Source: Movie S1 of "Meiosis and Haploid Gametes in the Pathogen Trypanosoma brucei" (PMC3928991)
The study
The authors infect tsetse flies with trypanosomes, the parasites that cause African sleeping sickness, dissect out the salivary glands, and examine the parasites found there by live and fixed-cell microscopy. They want to know which cell types are present in the glands and whether any of them could take part in mating.

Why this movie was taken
It shows the starting material, a freshly dissected salivary gland and what surrounds it, as it was available for analysis such as flow cytometry. It is a live phase-contrast sequence in a single panel, with no fluorescent marker shown. The large bent tube is taken to be the salivary gland. White arrowheads, where they appear, are added by the authors to point out individual trypanosomes of interest. The trypanosome strain, day of dissection, frame interval and scale are not stated for this movie; no clock or scale bar is visible in the two frames seen.

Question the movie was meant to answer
What does material from a dissected infected salivary gland look like, what does it contain, and how do the marked cells compare with what is around them?

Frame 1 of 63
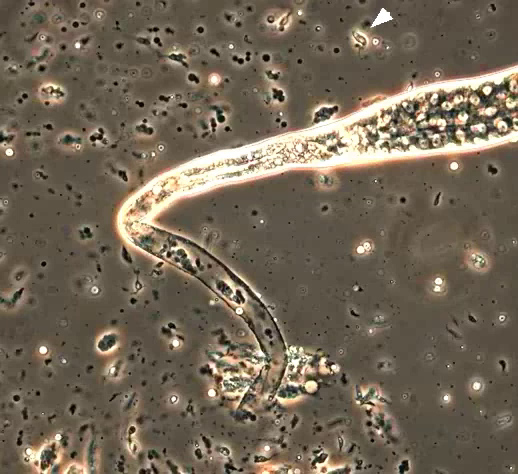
The salivary gland is where *Trypanosoma brucei* finishes its development in the tsetse fly. The gland is a blind-ended tube whose secretory epithelium makes saliva and drains through a narrower duct toward the mouthparts; in a related tsetse species a muscle sheath covers the secretory part [PMC4725261]. From other work, epimastigotes anchor to this epithelium by their flagella and multiply, while infective metacyclics are released into the lumen and injected at the next bite; meiosis and gamete-like cells have also been described here. The experiment asks which of these forms a dissected gland yields, and whether any could mate.

The gland tissue still holds its tubular shape. Its wide part is a cobbled epithelium of closely packed, rounded units, probably secretory cells, and it tapers past a sharp bend into a thin-walled, clearer stretch, probably duct, holding dark bodies. This stretch ends in ragged tissue, which suggests it was torn in dissection. The surrounding fluid is mixed: bright, droplet-like bodies (perhaps fat), dark granules and clumps, and scattered slender cells that could be trypanosomes. The marked trypanosome lies free outside the gland. It has a short, plump body with a thin flagellum projecting freely from one end, the outline described for gametes (small pear-shaped body, relatively long anterior flagellum) [PMC8939820], which are known from saliva spilling out of dissected glands [PMC4955137]. Shape alone cannot prove that identity, and one still frame cannot show motility or the route out.

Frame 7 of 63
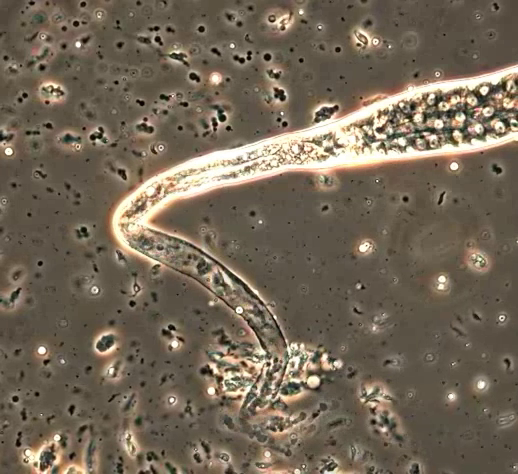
The dissected gland is emptying through its torn end, and the wide secretory part takes part in the push. Clumps in the thin-walled stretch travel from the bend to the opening, more material follows from upstream, and by the current frame a loose plume has spread beyond the tear, where there was little before. This one-way, collective movement points to bulk flow rather than cells swimming out individually. As it begins, the secretory tissue slides toward the bend by about a tenth of the neck's width. The slide starts at the wide end and reaches the bend a few frames later, and the neck swells by about 6%. A surge of lumenal contents coming from upstream would do this; muscle contraction outside the view is the likeliest source, though pressing or pulling on the gland cannot be excluded.

The stream now includes pale, elongated profiles as well as rounded clumps, so it probably carries trypanosomes with saliva and cell debris, though their stages cannot be read. The marked trypanosome stays near the same spot, but its free flagellum is straight in some frames and curled in others while its body barely shifts. It is therefore alive and beating without travelling.

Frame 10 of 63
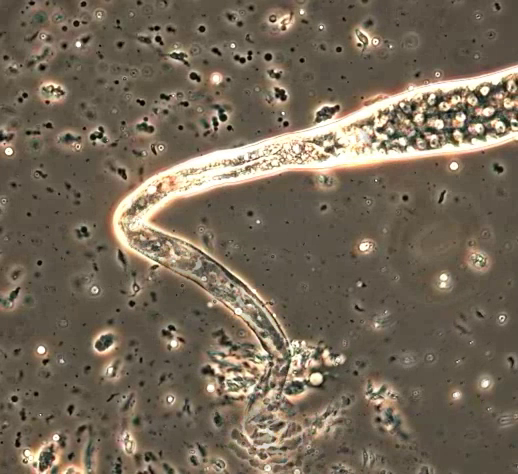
The gland keeps discharging through its torn end, and the wider part upstream is still supplying material. Dark rounded clumps pass down the thin-walled stretch and out first. A more continuous, streaky mixture then replaces them, and the plume beyond the tear thickens into folded, pale-edged layers. Smooth pale patches in the stream are unreliable detail, since fast flow and compression smear it.

As the dense material arrives, the upper and middle duct widens by about 5%, so the wall yields to pressure from inside; the duct is being stretched by the flow and is not squeezing it along. The wide gland, after its first slide toward the bend, begins to ease back. The surrounding fluid fits this: droplets on both sides of the opening shift away from it, as expected if expelled volume pushes the medium aside, and the ragged tissue at the tear backs slightly away from the plume with the duct end. The secretory units keep their arrangement, so the moving material is lumenal content rather than detaching epithelium. Many elongated profiles in the plume could be trypanosomes, but their stages and swimming remain unreadable within this flow.

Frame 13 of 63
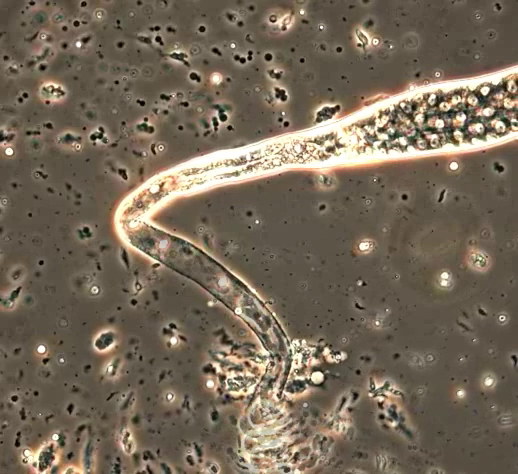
The gland is discharging its contents unevenly, in packets. A dense mass of dark, rounded profiles fills the middle of the thin-walled stretch early in the interval, and darker clumps then lie nearer the tear. Behind them the upper stretch becomes paler and more uniform, apart from a bright rounded body carried in with it, so dilute fluid, probably saliva, seems to follow the cell-rich material. This alternation probably reflects cells and debris aggregating in the lumen, and pulsed pressure could also contribute. The duct stays slightly distended around the dense mass, while the wide gland eases back from the bend, as if the first push is relaxing. No ring of constriction runs along the duct, so its own wall gives no sign of peristalsis.

Beyond the tear, the plume now piles into stacked, curved layers instead of dispersing at once. This suggests cohesive material, perhaps viscous saliva with entangled parasites, although compression probably exaggerates the layers. Individual trypanosomes still cannot be staged in this stream.

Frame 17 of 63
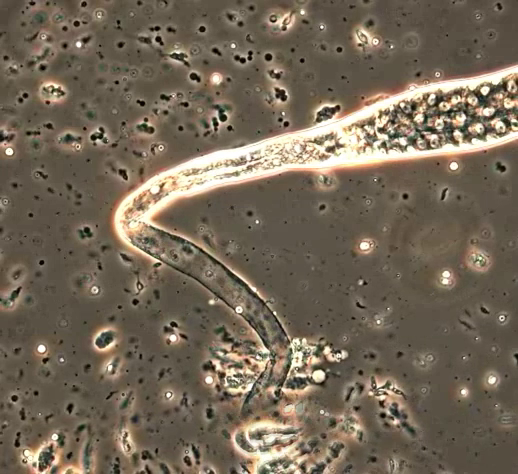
The gland has flushed a cell-rich packet out of its duct, and more dilute fluid now fills the space behind it. The dark, crowded profiles near the tear clear from the thin-walled stretch, which becomes more uniform, and a clearer gap opens between the torn end and the plume. This supports the earlier packet reading, with saliva probably following the packed cells. A bright rounded body rides in that fluid from the upper duct to beyond the tear within about four frames, so the clearing duct still carries a brisk flow. With the dense mass gone, the duct wall has sprung back much of the way, as an elastic tube would.

The expelled material moves away as a rounded, layered mass with a distinct edge instead of scattering, so it is probably held together by viscous saliva, debris and perhaps entangled parasites. Droplets on either side of the opening still shift slightly outward. One torn edge of the duct now lies farther out, as if the stream had pushed that flap aside.

Some small bodies in the duct keep their places while the contents change; these may be wall cells or adherent debris, although compression can hold such detail. None can be identified as an attached trypanosome.

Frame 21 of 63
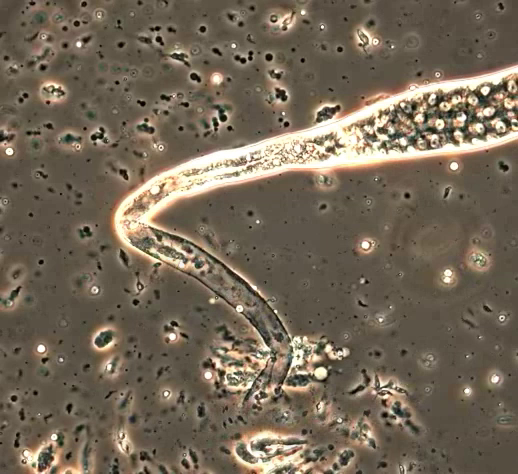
The gland is sending a second cell-rich packet into its duct, so the clearing in the last note was a gap between packets and not the end of emptying. A few dark, rounded bodies come past the bend first. A denser, streaky mass with clumps at its leading end follows and fills the upper duct, while the lower stretch remains dilute. Its lengthwise texture would fit slender parasites aligned by flow, perhaps bundled in viscous saliva, but strands of secretion or debris could look the same.

Just before the packet arrives, the narrow part of the gland nudges toward the bend and then eases back. This is a weaker version of the slide seen with the first discharge, so a fresh push from upstream probably sent it. Fluid kept moving through the gap: the ejected mass drifts farther from the tear, droplets on both sides still edge outward, and small rounded bodies now sit at the torn opening. The displaced flap lies slightly closer in again, perhaps recoiling as the flow slackened. The secretory units keep their arrangement, which again points to release of lumenal contents. Some profiles midway along the duct seem fixed, but compression makes adhesion uncertain.

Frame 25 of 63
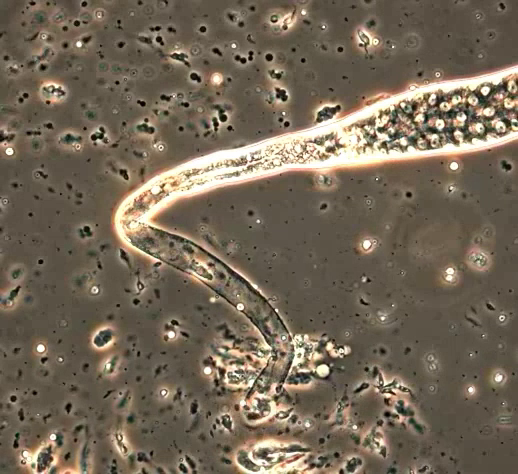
The gland has pushed the second packet through its duct and is now extruding it at the tear. The packet's clumps pass the middle of the duct, then draw out into lengthwise streaks that follow its curve. A faint rounded bulge next forms at the opening and swells into a compact, sharply bordered mass holding granules and small rounded bodies.

The contents bulge as one unit rather than scattering, as the first packet did, which strengthens the idea of cohesive material: probably viscous secretion binding cells and debris, folding as it leaves the narrow outlet. Its bright border fits a refractive difference from the medium, though a membrane or wall fragment could look similar.

Another clump already follows in the upper duct, and droplets beside the gland still edge outward, so the wider gland probably remains under pressure. The duct shows no squeezing wave. Some clumps appear to pause midway, but compression may retain their images. No trypanosome can be identified in the extruded mass.

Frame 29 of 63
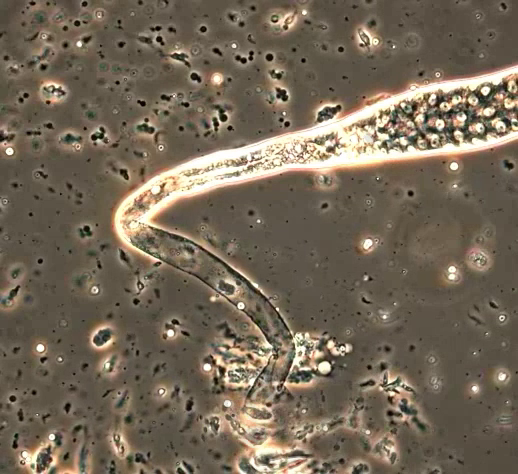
The gland is still discharging, but its duct now delivers small compact clumps separated by dilute fluid instead of one long packet. The clump last seen in the upper duct passes the middle as a pale, elongated body. An oval, granular clump, probably the same one, then fills the torn opening lengthwise and next lies just outside, turned across the outlet. It probably turns because the flow slows and spreads on leaving the duct and meets material already piled there. A darker clump follows, advancing toward mid-duct, so the wide gland is still supplying material.

The earlier bulge is pushed outward and opens into a loose arc of small bodies, which weakens the idea of a membrane around it and favours viscous secretion binding cells and debris. Droplets on both sides still edge away, while duct width and the secretory epithelium look unchanged, so pressure from upstream remains the likelier drive. Whether the clumps contain trypanosomes cannot be told.

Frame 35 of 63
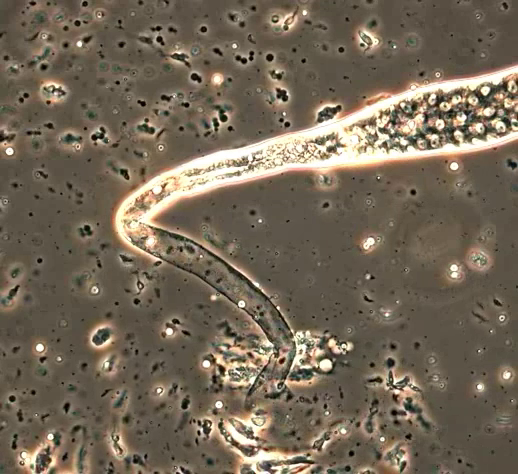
The gland is still discharging, but its duct now carries mostly dilute fluid with small, scattered bodies, so the cell-rich packets have thinned out for now. The last dark clump passes from mid-duct to just above the tear. A rounder body with a pale rim then sits in the opening and comes to rest a little beyond it. This is probably the same clump, turned end-on or shifted in focus as it leaves. It advances less beyond the outlet than within the duct, as expected where the stream widens and meets piled-up material.

The earlier oval clump is pushed outward against that pile. Droplets on both sides still edge away, so fluid keeps leaving even without packets. A bright rounded body appears just past the bend, so upstream supply has not ended. The small dark bodies in the duct look more distinct at the end, but refreshed compression may have sharpened them; none can be identified as a trypanosome.

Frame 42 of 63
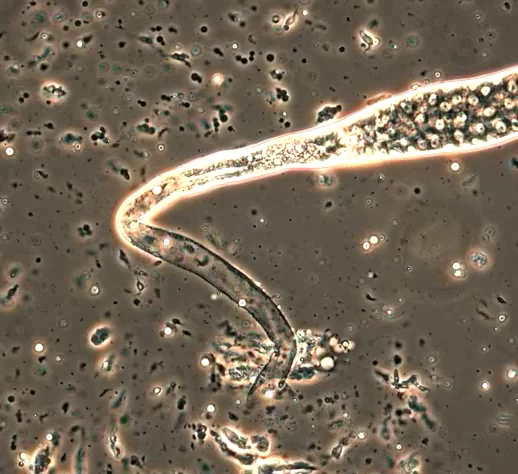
The gland keeps draining a dilute stream, and the bright, rounded body last seen past the bend now marks its path. It travels down the middle of the duct, nears the tear and ends just outside the opening. It takes longer over this than the bright body that followed the first packet, so the flow has slackened. Its rounded, refractile look suggests a lipid droplet or a rounded cell rather than a slender trypanosome, and its passage fits passive carriage. Some similar droplets in the surrounding fluid could therefore have come from the lumen, although torn fly tissue remains an equally plausible source.

As the body enters, the narrow part of the gland slides a little toward the bend and then returns, while the secretory units keep their arrangement, so the weaker flow is probably still pushed in pulses. A second bright body and a few dark ones appear in the upper duct by the end, so supply continues. Outside, the rounded clump joins the layered pile, which is pushed slightly farther out, and small dark bodies sit scattered beside the outlet. A bright droplet midway along the duct stays put while material passes, so it is probably on the wall or outside it. No trypanosome can be identified in the stream.

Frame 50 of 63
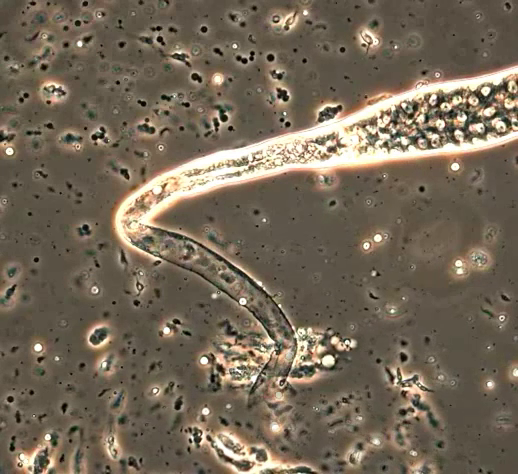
The gland still discharges under pressure, now releasing bodies in near single file within dilute fluid. A dark, crescent-like body leads the second bright one down the duct. Their spacing changes little until the dark body leaves the tear, then shrinks sharply as the bright one reaches the outlet. The first bright body, already outside, creeps only a short way while the second travels most of the duct. This strengthens the passive-carriage reading: the stream slows as it widens. The dark body appears slender and lies crosswise outside, so it may be a flattened clump turning in the slowing flow; shape alone does not make it a trypanosome.

The narrow gland again nudges toward the bend and eases back, and a fresh group of dark clumps enters the upper duct soon after, so the thinning was another gap, not exhaustion. Droplets still edge outward. By contrast, the marked pear-shaped trypanosome above the gland stays in place while its free flagellum changes from a hook to a straighter line, so it still beats, though it looks less lively than at the start. Near the bend, a small refractile round body holds its place; it could be a cell seen end-on.

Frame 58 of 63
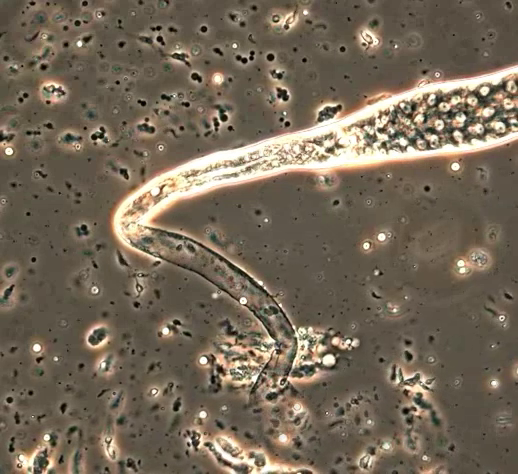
The gland is flushing the clump group out as a loose train, not a solid packet. Its leading dark clumps pass mid-duct, bunch in the lower duct and leave past the torn flap. A second compact pair follows into the lower duct, while the upper duct becomes paler again with only small bodies near the bend. Meanwhile the secretory tissue starts another slide toward the bend, seen first at the wide end and some frames later at the neck and bend. This repeats the pattern of the first discharge and favours a push that travels down the gland, most simply a contraction of its muscle sheath.

Outside, the two bright bodies creep and drift sideways as dark clumps collect around them, and droplets still edge outward, so the outflow spreads around earlier deposits.

Away from the stream, a free trypanosome swims up to a cluster of slender cells. It first looks rounded, then turns to show a small pear-shaped body with a thin tail, and ends close against one arm of the cluster. It moves against the outward drift of its surroundings, so it is probably swimming. Whether it meets a mate, a flagellum or only sticky debris cannot be told. Near the bend, the round refractile body begins to stretch into a slender cell.

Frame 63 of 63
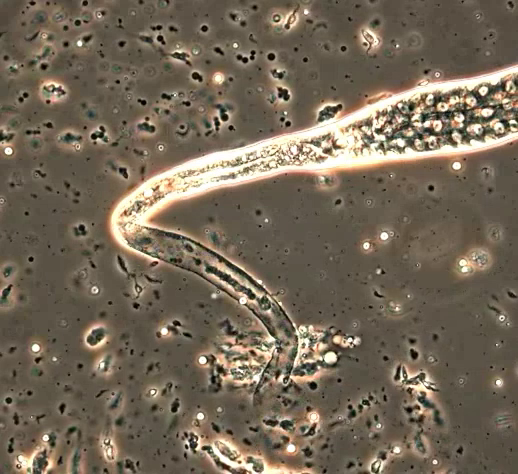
The gland makes a strong new push as the movie ends, and it sends a packet down the duct as a cord. The secretory tissue slides toward the bend again, at the wide end first and at the neck and bend last, by about a tenth of the neck's width, and the neck swells by about 5%. Elongated, wavy material enters past the bend and becomes a beaded strand with a rounded leading end, which advances sharply in the last frame toward the lower duct. It keeps much the same length, so its parts are bound together: cells or debris strung in viscous saliva, perhaps including parasites. The first discharge began with the same slide and swelling, so a travelling contraction upstream probably drives both. Earlier clumps creep outward beyond the tear, and small dark bodies follow the strand, so emptying is unfinished.

Outside, live trypanosomes behave differently from this carried material. The cell near the bend lies out full length, wriggles and moves nearly one body length from where it sat. The pear-shaped cell that reached the cluster now lies alongside one arm. The marked cell still flexes its flagellum in place. The preparation is therefore a mixture of lumenal contents, fly material and living parasites, some with a gamete-like shape, but the movie shows neither fusion nor the cells' DNA content.

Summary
The tsetse salivary gland makes saliva in its wide secretory part and drains it through a narrow duct. In infected flies it also houses the final trypanosome stages. Here the duct appears torn, and the gland empties through the tear from the first frames to the end (frame interval unknown).

The discharge is uneven. A first cell-rich packet leaves by about frame 17, piling up in layers at frame 13. Dilute fluid follows, then a second packet enters at frame 21 and emerges as a compact mass at frame 25. Small clumps and dilute fluid follow to frame 42, a loose train of clumps to frame 58, and a beaded strand fills much of the duct at frame 63.

Bodies travel fast in the duct and creep outside it, so bulk flow carries them. The push comes from upstream and is pulsed: the secretory tissue slides toward the bend with the first discharge (frames 2–7) and the last (frames 59–63), with weaker slides between. The thin duct widens by 5–8% around the first dense packet and then largely recovers. Live trypanosomes outside move on their own: some beat in place, and at least two travel a short way.

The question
The movie answers much of it. A dissected gland yields a mixture: secretory tissue that keeps its arrangement, lumenal material leaving through the duct (frames 7–63), refractile droplets, dark debris and free trypanosomes. Frames 13, 25 and 63 best show the discharge.

The marked cell (arrowhead in frames 1–2) has a short pear-shaped body and a free flagellum, which straightens and curls from frame to frame while the body barely travels. It differs from the slender cells, round droplets and dark clumps around it, and resembles the promastigote-like cells in one of the study's companion movies. This is the shape described for gametes [PMC8939820], and gametes are known from saliva spilling out of dissected glands [PMC4955137]. It is therefore a good gamete candidate, but this movie shows no DNA content and no fusion, cannot count such cells, and does not prove that the marked cell came from this gland. Parasites inside the stream cannot be identified with confidence.

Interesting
1. The gland may empty by muscle contraction. Its slides start at the wide end and reach the neck and bend about three frames later, the neck swells by about 5–6% in the two strongest, and background bodies do not slide with it. A muscle sheath with its own nerve supply covers the secretory part in *Glossina pallidipes* [PMC4725261]. I am fairly sure of the travelling slide and less sure of its cause; pressing or pulling on the gland outside the view remains possible. Test: film the whole gland, with and without blocking muscle contraction.

2. A pear-shaped cell swims up to a cluster of slender cells and lies against one arm (frames 52–63). It could be a contact between cells or simple trapping, and the movie ends too soon to tell. Confidence in the approach is good; its meaning is open. Test: follow such contacts for longer with two differently labelled strains.

3. The lumenal contents leave as cohesive packets and a strand (frames 13, 25, 63). Parasites may be bundled in viscous saliva, which could affect how many are injected per bite. The cohesion is fairly certain; its composition is a guess. Test: labelled parasites and a DNA stain, comparing infected with uninfected glands.

